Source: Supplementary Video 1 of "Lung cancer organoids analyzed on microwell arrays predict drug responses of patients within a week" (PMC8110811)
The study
The authors process human lung tumour tissue mechanically, without enzymes, to obtain material for organoid culture, and then use small-volume microwell chips to test anticancer drugs on it. Tissue is minced, gently pushed through a 100 µm strainer, and the pieces caught on a 40 µm strainer (about 40 to 100 µm) are kept overnight in suspension in a lung cancer organoid medium before being seeded in Matrigel.

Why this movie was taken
It follows the suspension step, before Matrigel and before any drug. Single-panel greyscale transmitted-light view, apparently bright-field, with no fluorescent marker. The preparation contains clusters of epithelial cells and can also contain necrotic and fibrotic debris; nothing is labelled in the frames. The patient and tumour type are not stated. The printed clock runs from 0 to 24 h; about 481 distinct frames suggest roughly 3 min between images (inferred). Scale bar 100 µm.

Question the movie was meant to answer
What happens to the shape, outline and arrangement of the tissue-derived material during a day in suspension, and does all of it behave alike?

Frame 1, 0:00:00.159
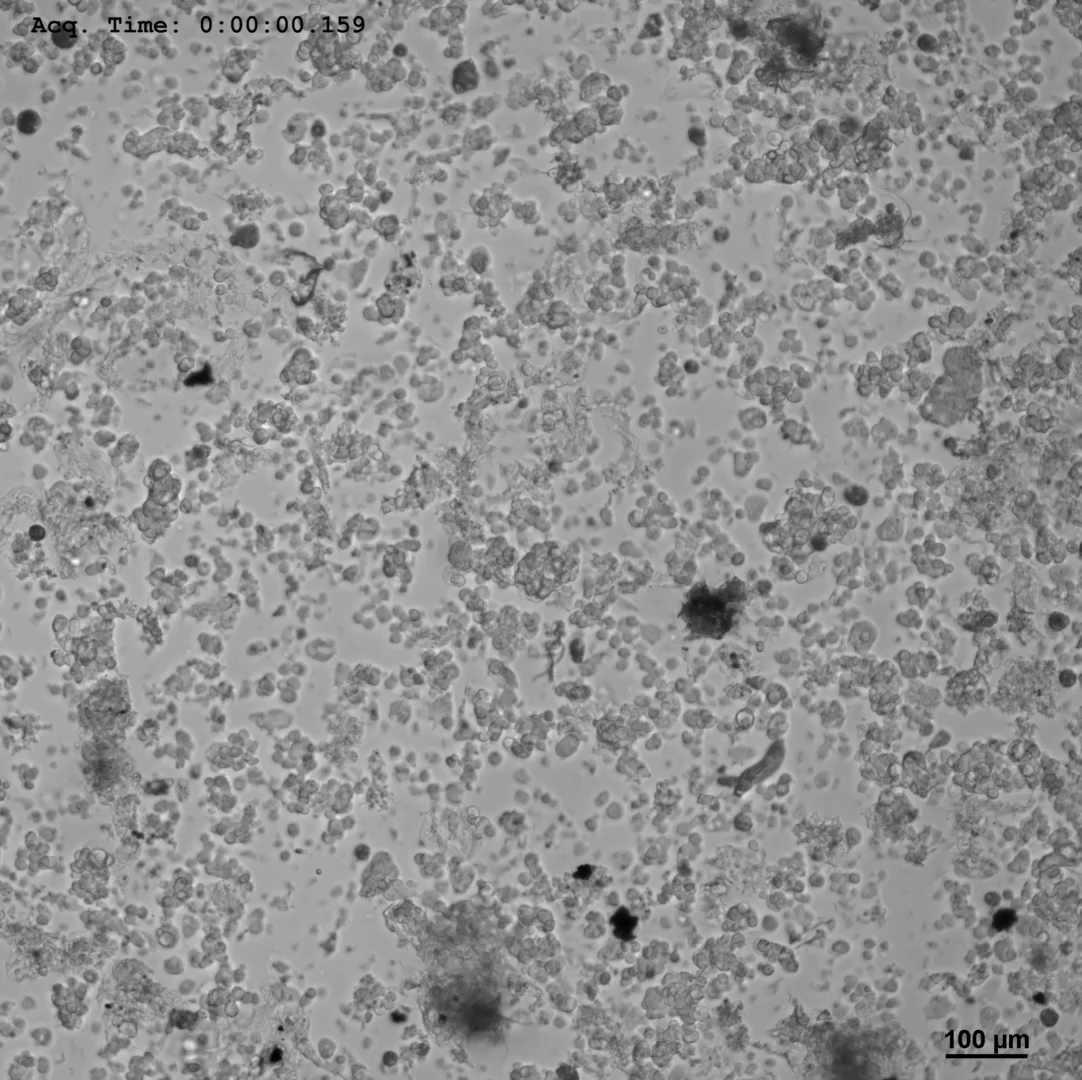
This is a suspension of human lung tumour broken up mechanically, so the carcinoma cells should have kept many of their surface adhesion proteins and some of their original contacts. In other epithelial clusters, E-cadherin junctions couple neighbouring cells and link to cortical actomyosin. Contraction then pulls the cells together, minimises exposed surface and smooths the outline into a compact spheroid, while cells that lose all contact risk anoikis. A day without matrix therefore asks which pieces still have living, adhesive, contractile cells: these should round up or join, whereas dead tissue and matrix should stay passive.

At the start, the tissue is freshly dispersed and barely organised. Most clusters are loose and bumpy like bunches of grapes, with individual cells bulging separately at the edge, which suggests low tension across the cluster. Many single cells and pairs lie between them, although the nominal fraction is 40 to 100 µm, so small material was carried over or shed. A few bodies already have smooth, continuous borders. Among them lie ragged granular patches, probably necrotic, and curved strands that may be stromal fibres. The dense, opaque fragments could be carbon pigment, common in lung, or compacted debris. Without labels, neither cell identity nor viability can be settled from one frame.

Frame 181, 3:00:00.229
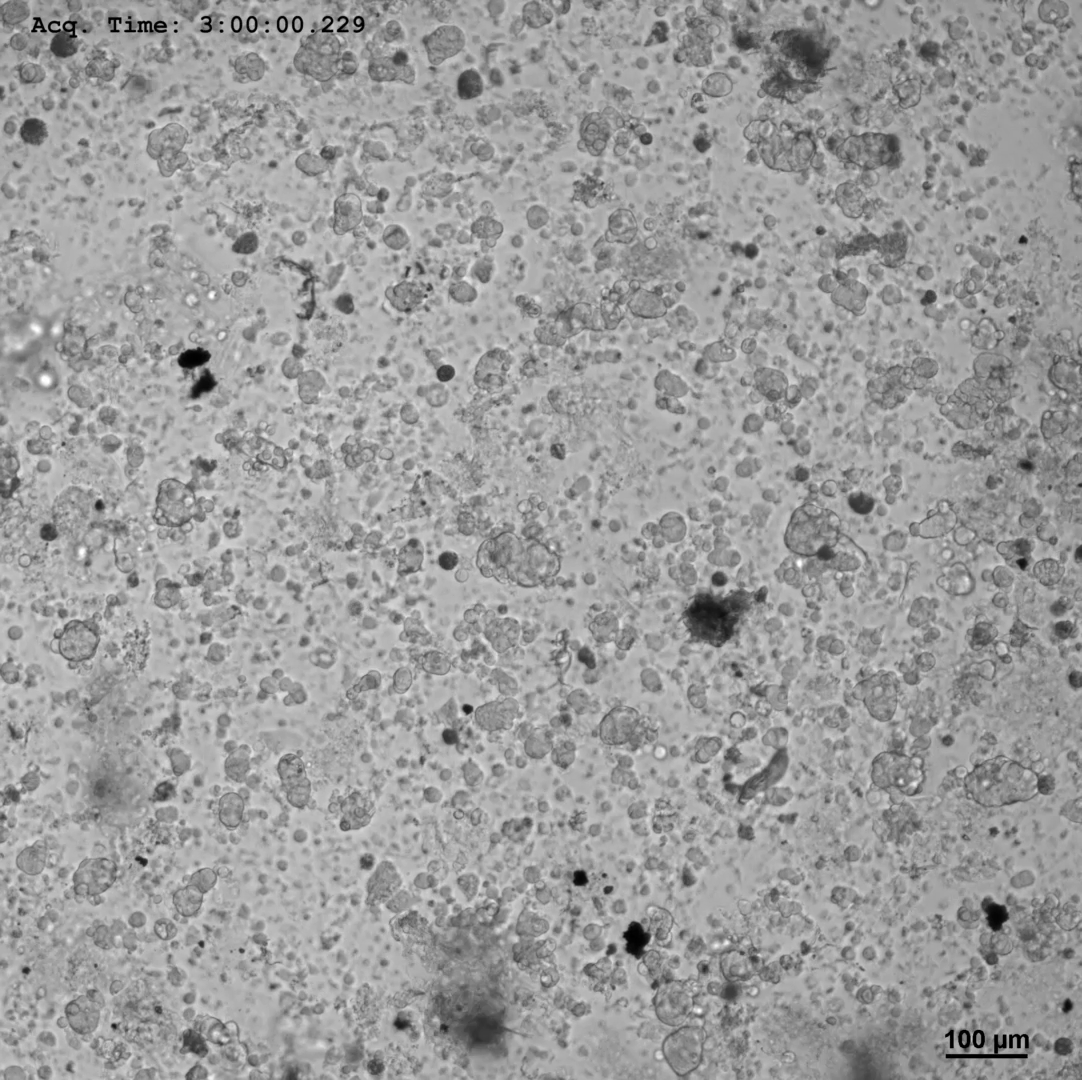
The living clusters are tightening into cohesive epithelial bodies, fastest in the first hour. The cells probably expand their cadherin contacts while cortical actomyosin contracts, so cell borders flatten together and the cluster surface comes under shared tension. Three hours is too short for growth to explain this. In the grape-like chain beyond the curved strand, cells begin to flatten against each other within half an hour. The larger end compacts into two smooth lobes by about 1 h, and these merge into one oval with a nearly continuous rim by 2 h, leaving a dark granular piece outside. The chain meanwhile parts into two clumps by about 1.1 h, with a few bridging cells left between them; each half probably pulled toward its own centre until the weak bridge gave way. The mid-field cluster is already smooth-rimmed by 1 h and joins its neighbours into one two-lobed body from about 2 h, so contraction can both separate and unite.

The opaque fragments and curved strand keep their shapes, as expected of passive material. Fine particles fill the clear gaps mostly within 30 min, probably by settling, since a second opaque fragment also lands beside the first within 15 min; shedding may contribute. Bright round inclusions in some clusters could be vacuoles, small lumens or dying cells.

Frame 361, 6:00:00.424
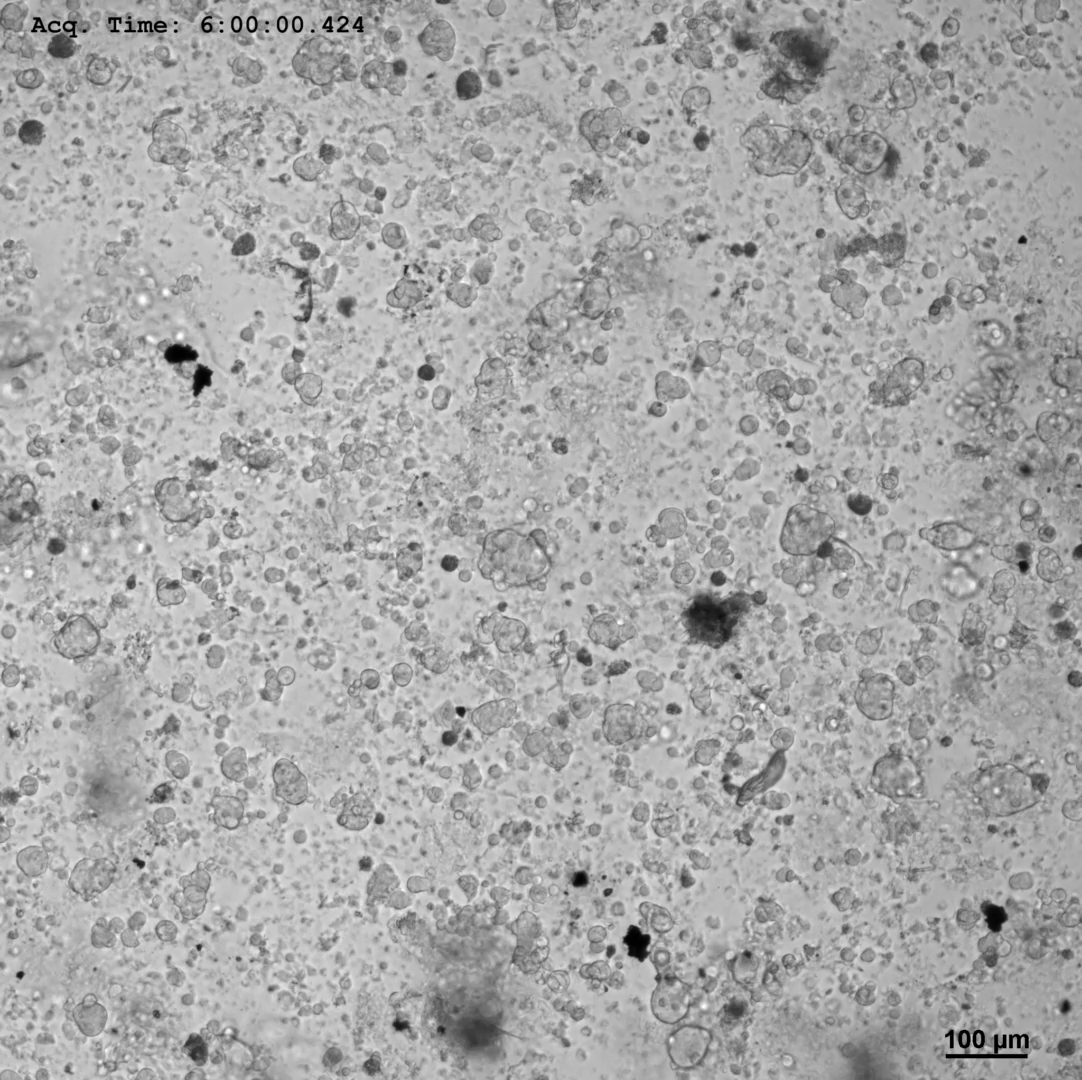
Clusters that had only touched are now becoming single epithelial bodies. The two-lobed body near mid-field loses most of its waist and is compact by 6 h, only about 1.3 times as long as wide, though its surface is still bumpy and notched where the lobes met. Its cells have probably exchanged neighbours and extended shared junctions under cortical tension, as in the liquid-like fusion of other epithelial aggregates. A stacked group left of the curved strand similarly becomes one smooth oval.

The small cluster near the left edge absorbs or flattens its protruding cells, mostly by about 4.5 h, and gains a sharper, continuous rim. That rim fits a taut outer cell layer, but does not prove polarity or a lumen.

One cluster near the upper right rounds up while its dark end becomes a cap outside the new border, suggesting that cohesive cells exclude non-adhesive material. Behaviour remains mixed: another left-hand cluster still carries round bodies at its edge, many single cells stay separate, and the opaque fragments do not round.

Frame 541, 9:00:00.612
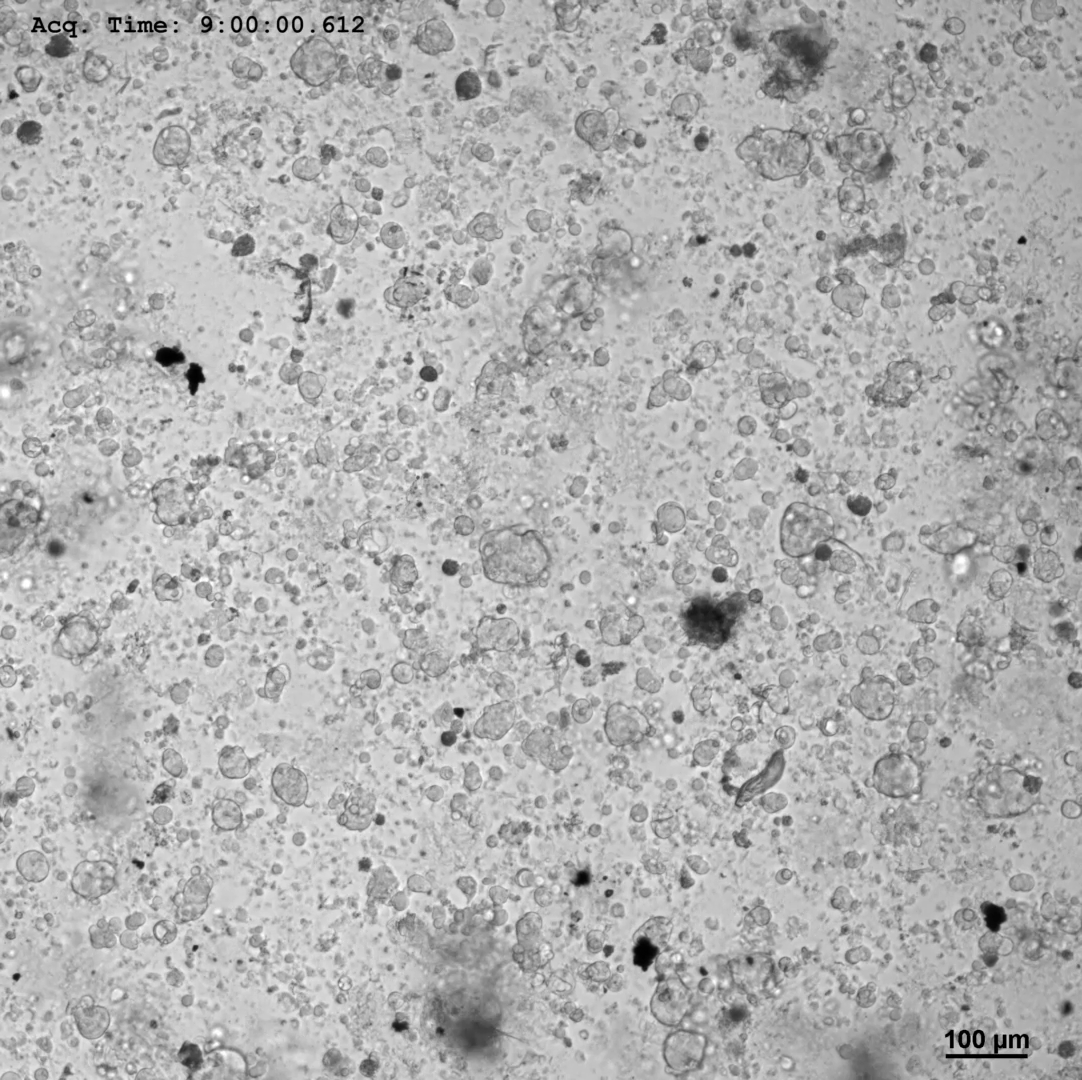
The larger epithelial clusters are now refining their surfaces: boundary cells probably flatten and share a continuous actomyosin cortex, so the bulges of individual cells disappear. The large mid-field body is still scalloped at 6 h but has a smooth, almost unbroken rim by about 8 h, with little change in size. The lobed cluster at the upper left becomes a rimmed oval, and several others round up. The little change in size favours rearrangement over proliferation, though division inside cannot be excluded.

Smoothing is not one-way. The small left-edge cluster keeps its sharp rim until about 8 h, yet by 9 h its outline is uneven, with round bodies at the edge. It may be extruding or blebbing cells, or a focus shift may contribute, so its earlier rim was not a settled state. A neighbouring clump draws together but stays knobbly, suggesting weaker adhesion or dying cells.

Passive material does not round, but it can be moved. Near the lower edge, an opaque fragment linked by small cells to a nearby cluster shifts about 12 µm toward it, while the curved strand and another opaque fragment stay in place, so the attached cells are probably pulling.

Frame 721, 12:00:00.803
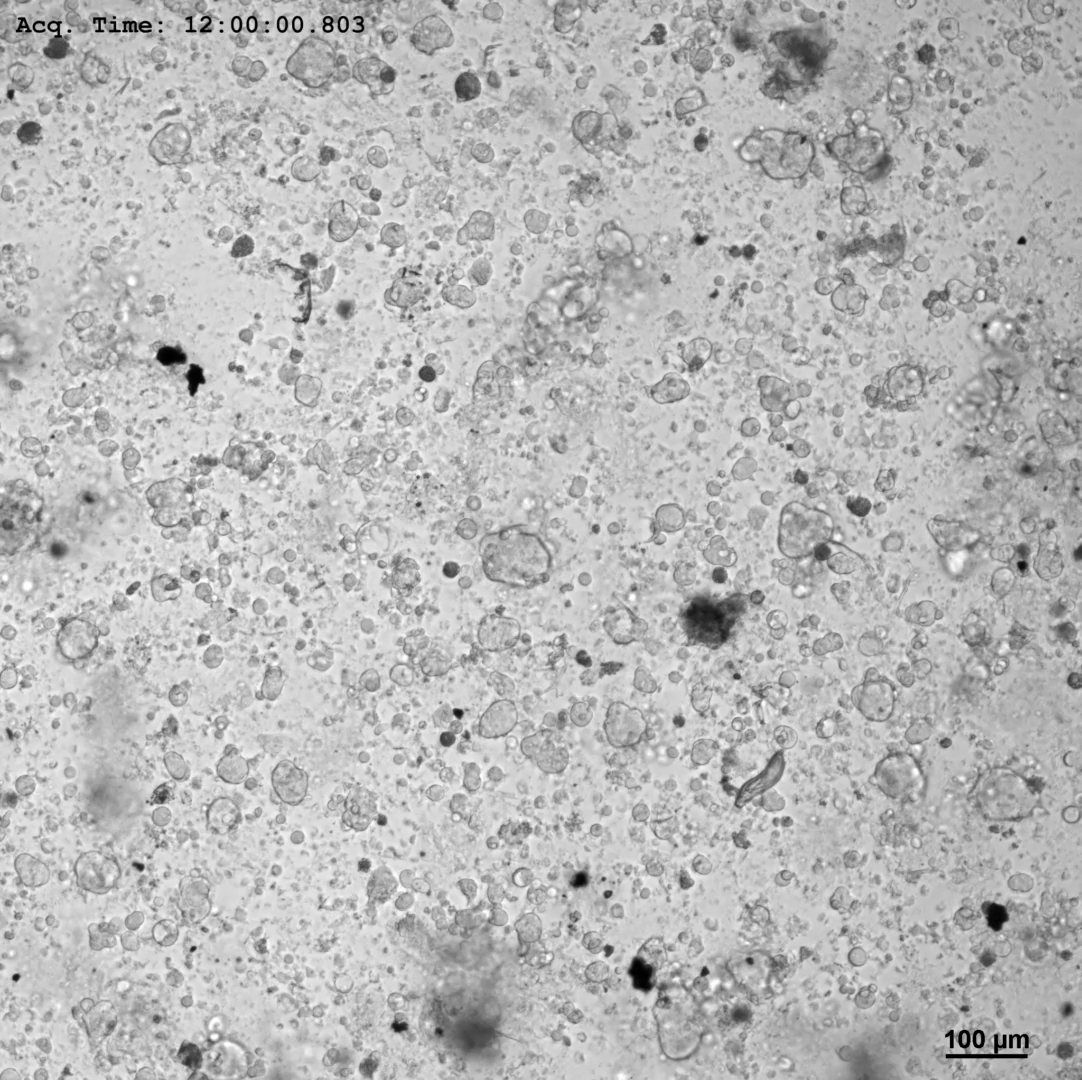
Fusion and rounding continue in the adhesive clusters, while some weaker ones lose their borders, so the population is separating by behaviour. Near the lower edge, two stacked bodies meet at about 9.5 h, lose the boundary between them by about 11.5 h and become one elongated, smooth-walled cluster. It has not yet become round, as expected if shared tension is still moving cells after the junctions join. The opaque fragment attached at its upper end is carried about 26 µm toward it over the same three hours, while the curved strand does not move, so the joining cells probably exert real traction. Left of the strand, a bumpy oblong becomes a compact oval. Toward the left edge, a cluster fringed with round bodies gains a nearly continuous rim, so surface irregularity can be temporary.

The ragged clump at the upper right resolves into a rounded core with granular material beside it, again suggesting that cohesive cells leave loose material outside. In contrast, a small oval left of the large mid-field body is turning granular and starting to lose its rim. Failing adhesion or death is likely, though focus could contribute. The large mid-field cluster barely changes size, so remodelling still explains more than growth. The opaque fragments and strand do not round.

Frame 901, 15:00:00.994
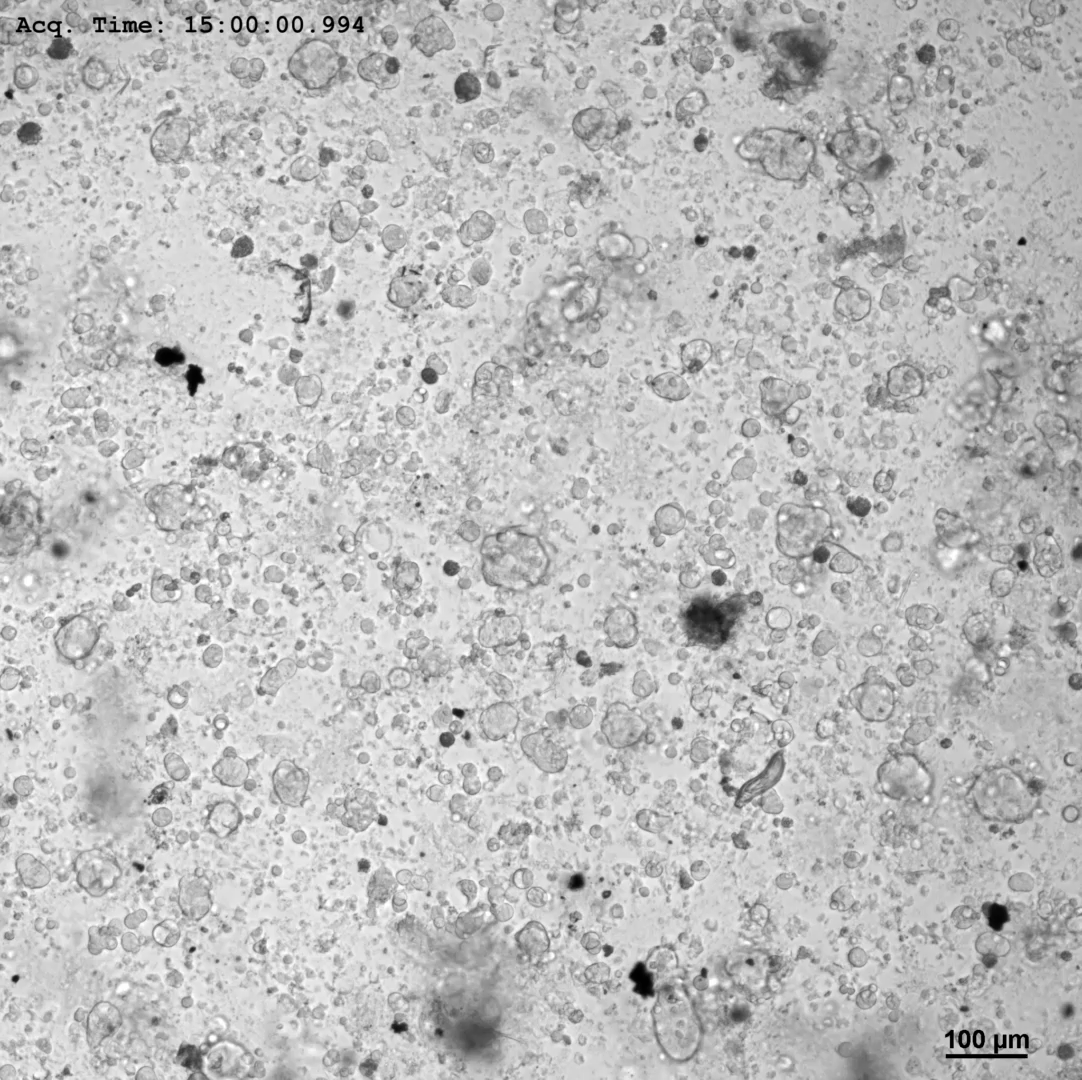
Most adhesive clusters now have a cohesive shape and are mainly rounding further under shared surface tension. The elongated fused body at the lower edge closes its vague upper end into a complete oval rim, leaving a small round body outside. Right of mid-field, the tapered piece beside the angular cluster shortens into a separate oval, while the angular cluster itself keeps its squared outline. Below the dispersed strip at the upper right, a lobed cluster becomes nearly circular.

The large mid-field cluster keeps its size, but its interior now shows bright compartments and its rim is slightly bumpier. Its cells may be forming vacuoles or small lumens, or some may be dying; focus could contribute, so a smooth rim is again not a fixed endpoint.

Next to the dark fibrous clump, one member of a touching pair of cell-like bodies swells. It is already partly clear at 12 h, loses most of its remaining contents within about an hour, and expands from about 25 to 33 µm as a clear sphere with an unbroken rim, while its partner stays small and granular. It has probably lost control of its volume, through a growing vacuole or a fluid-filled bleb. The opaque fragments and curved strand still do not round.

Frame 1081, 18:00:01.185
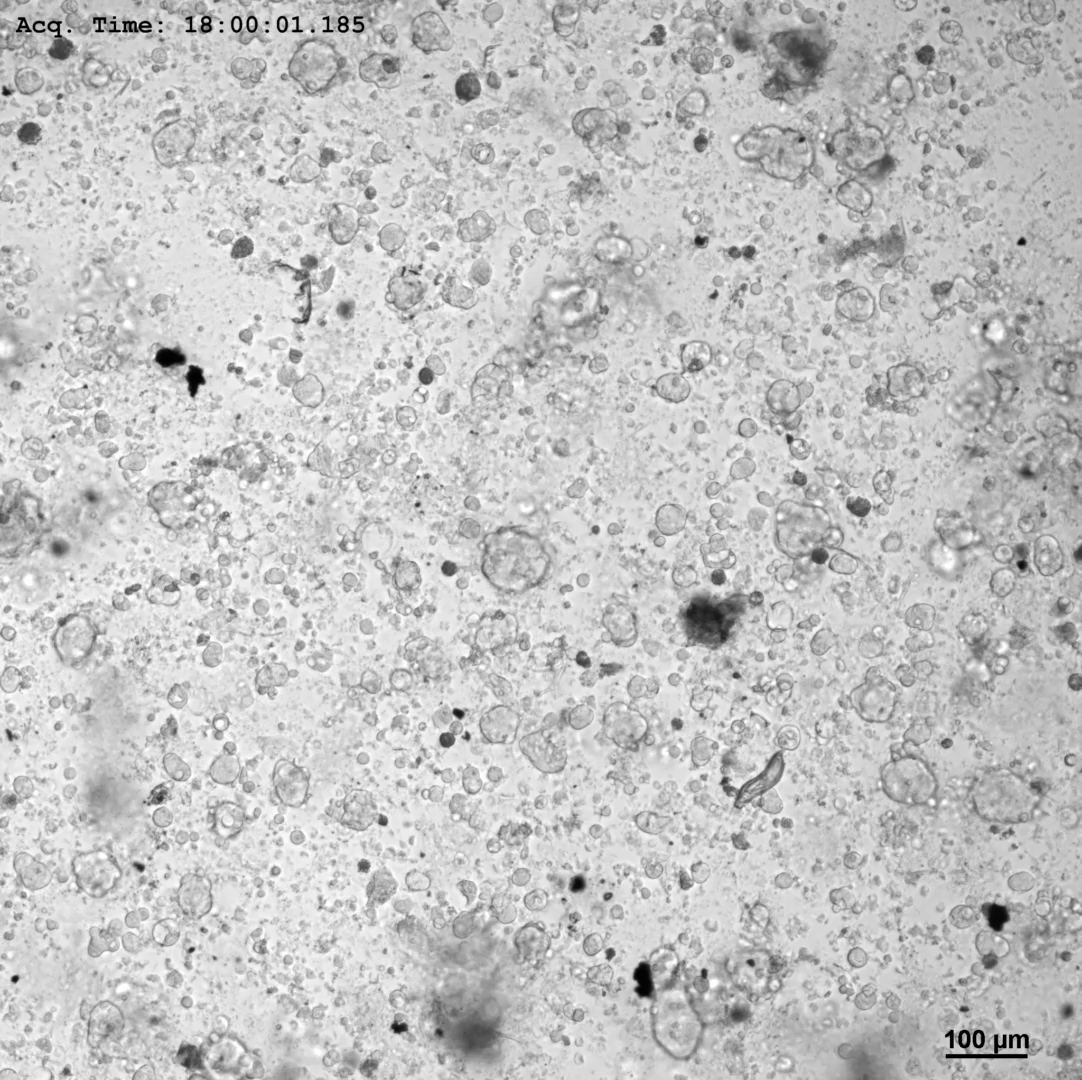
The adhesive clusters have slowed their large-scale fusion and are now mostly remodelling in place, through small shifts in tension, cell position and fluid content. Right of mid-field, the small oval becomes slightly rounder but stays oval, and the angular cluster beside it hardly changes, so rounding there has nearly stalled. The oval at the upper left enlarges by about a tenth in outline area, which could be swelling, flattening or growth.

Others are less smooth. The fused body at the lower edge becomes shorter and more angular, and the small body once outside it now abuts its upper end, perhaps beginning to join. A cluster at the lower left is an uneven, bumpy ring around a bright interior, while the large mid-field cluster stays scalloped at similar size. In the lobed cluster left of the fibrous clump, round cells bulge from the edge at about 16 to 17.5 h and partly flatten back by 18 h, leaving an elongated oval. Uneven contraction, fluid or cell extrusion could explain these surfaces.

Left of the curved strand, a small oval shows an inner outline by about 17 h, then within an hour becomes a smooth body beside a granular one, probably two cells separating, one of them damaged. The clear sphere beside the fibrous clump stretches and its upper wall folds inward. The strand and opaque fragments remain unrounded.

